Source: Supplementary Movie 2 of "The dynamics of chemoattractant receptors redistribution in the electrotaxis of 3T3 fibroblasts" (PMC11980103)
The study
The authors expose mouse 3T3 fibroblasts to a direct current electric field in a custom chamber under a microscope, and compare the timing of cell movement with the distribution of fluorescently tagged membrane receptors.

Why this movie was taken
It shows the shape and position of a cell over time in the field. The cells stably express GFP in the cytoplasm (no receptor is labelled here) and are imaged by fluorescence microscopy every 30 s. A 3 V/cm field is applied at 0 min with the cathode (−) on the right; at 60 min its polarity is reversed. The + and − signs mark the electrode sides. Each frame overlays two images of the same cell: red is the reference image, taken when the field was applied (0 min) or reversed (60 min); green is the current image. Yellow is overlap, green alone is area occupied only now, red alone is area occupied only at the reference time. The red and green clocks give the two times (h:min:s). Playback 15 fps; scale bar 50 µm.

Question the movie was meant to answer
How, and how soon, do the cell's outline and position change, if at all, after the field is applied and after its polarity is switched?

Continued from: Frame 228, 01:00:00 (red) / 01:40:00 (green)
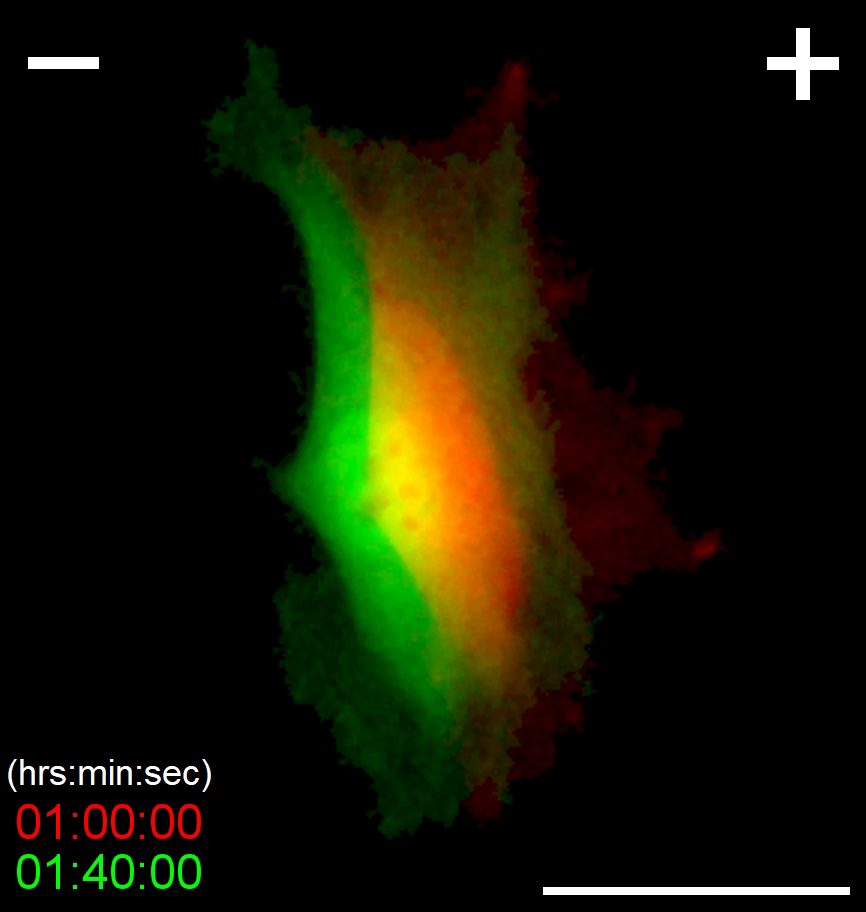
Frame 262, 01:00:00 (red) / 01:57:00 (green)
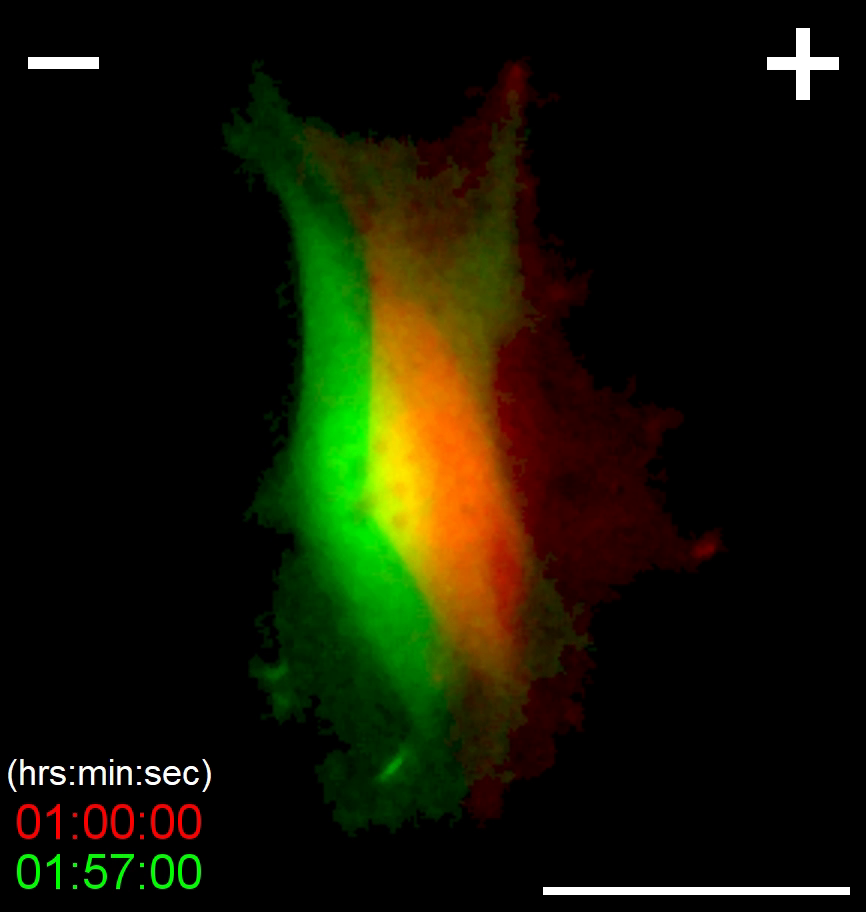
The fibroblast's rear release slows, and its body nearly pauses while new fronts keep remodelling. The middle of the old front withdraws another 8 µm or so, mostly by about 105 min. It then stays as a smooth concave edge between the upper trailing lamella, which narrows, and a lower trailing corner that barely moves. These two sites are probably still adhered, with myosin tension bowing the edge between them.

The probable nuclear spots gain only 1–2 µm, against about 6 µm before. The remaining anchors may hold the body back, or the body may have caught up with its fronts and need new traction ahead.

Those fronts shift toward the lower half. The lower lamella and tip extend roughly 6–8 µm cathodeward, and the blunt middle corner becomes a thin sheet that fills much of the gap below it. Transient bright patches, probably ruffles, appear along these margins, while the upper process shortens and narrows. Cathodal protrusion thus persists even when the body scarcely moves.

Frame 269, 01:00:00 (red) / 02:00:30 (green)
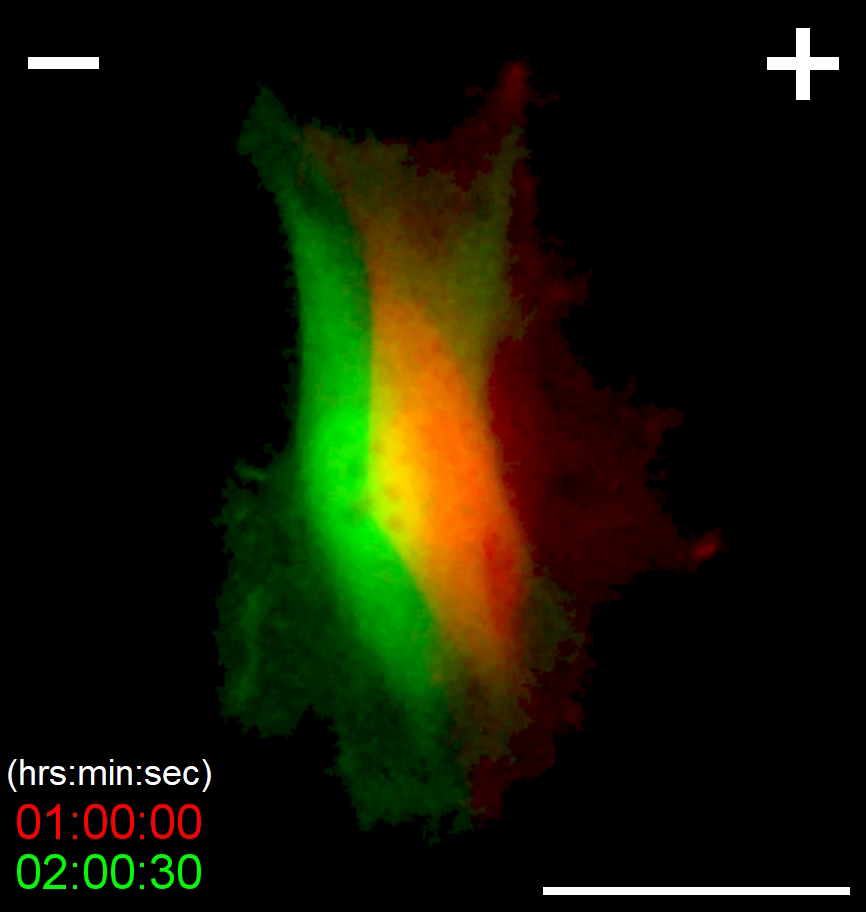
The fibroblast merges its separate cathodal protrusions into one broad front, while its body still barely moves. Until about 118.5 min the middle process and the lower lobe remain separated by a concave edge. Over the next 1.5 min a thin sheet fills that gap by roughly 8–10 µm. This is fast for a fibroblast lamellipodium, so actin assembly was probably helped by folded membrane spreading flat. Bright ruffle-like folds mark the lobe before the sheet expands; a fainter ridge remains behind the new edge, consistent with a raised margin settling onto the substrate.

The upper process shortens by about 4 µm and the trailing upper lamella keeps withdrawing, so protrusion is concentrating in the lower half. The middle of the rear and the probable nuclear spots shift only about 1 µm: new area has not yet become traction that moves the body. An hour after reversal, protrusion still favours the new cathode, supporting field steering, although this remains one cell.

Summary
A crawling fibroblast moves when actin-driven protrusion, adhesion and myosin contraction are coordinated; the field appears to bias where protrusion starts. This cell began elongated with competing ends. Extensions appeared on several sides by 3 min, and cathodal growth predominated from about 4–5 min. The anodal tail withdrew largely within 10 min, but the body lagged. At 46.5–47 min the upper rear snapped forward; the probable nucleus jumped about 4 µm with it and advanced about 4.5 µm more by 51 min. The remaining anodal corner began to give way only from about 53.5 min, with a smaller further advance.

After reversal at 60 min, that corner sprang its last 4 µm toward the new anode by 61 min. New lobes appeared by 3 min after the switch and a cathodal sheet by 6 min, while the old rear still drifted the old way. That rear regained its starting position by about 74 min and became the advancing side. The old front collapsed mainly at 86–100 min, fastest after 97 min. The body then slowed, while separate protrusions merged into a broad lower front by 120.5 min. The molecular machinery is inferred: cytoplasmic GFP shows only shape and approximate thickness.

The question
The movie answers this partly: clearly for this cell's shape and position, less so for causation. Outline bias appeared about 4–5 min after field onset, but clear body translocation came only at about 47–51 min, with more to 60 min (17, 47 and 60 min frames). After reversal, cathodal protrusion began within 3–6 min, the middle of the old rear reversed direction at about 8–9 min, and by 83 min the probable nucleus had moved about 6 µm from its turning point, some 3 µm beyond its 60 min position (66, 83 and 120.5 min frames). Reversal of direction with polarity strongly suggests field steering. This cell has no pre-field record or zero-field control, so its exact latency stays uncertain, but two companion cells from the study, labelled for F-actin and vinculin and filmed for 10 min before the field, also moved cathodeward and turned back after reversal. In other work, 3T3 cells moved randomly without a field and toward the cathode at 3 V/cm (PMC11231101). The sensor is not visible.

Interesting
1. Rear adhesion may limit body movement, anchor by anchor. The 10–18 µm snap within 30 s is clear, and elastic recoil likely: the companion F-actin cell also lost a long tail within about a minute, leaving small fragments behind. Gating is moderately likely for the upper rear, whose release moved the body most; the corner's release added only about 3 µm, and the later old-front collapse did not gate the body. Paxillin imaging with traction-force microscopy, varied fibronectin density and mild myosin inhibition could test it.

2. The cell repolarises from its ends. After reversal, lobes formed at the lower end and upper corner while the tense middle still drifted the old way, and the middle turned only at about 8–9 min. High tension or residual RhoA activity may locally delay protrusion. The pattern is clear, the cause uncertain. Rac and RhoA biosensors, laser relaxation of the edge and cells on micropatterns could separate geometry from signalling.

3. The lower front may use stored membrane. At 118.5–120 min a sheet filled 8–10 µm in 1.5 min beside ruffle-like folds. Unfolding is plausible, but my confidence is low to moderate. Fast three-dimensional imaging of membrane and actin, with Arp2/3 inhibition, could distinguish unfolding from rapid assembly.

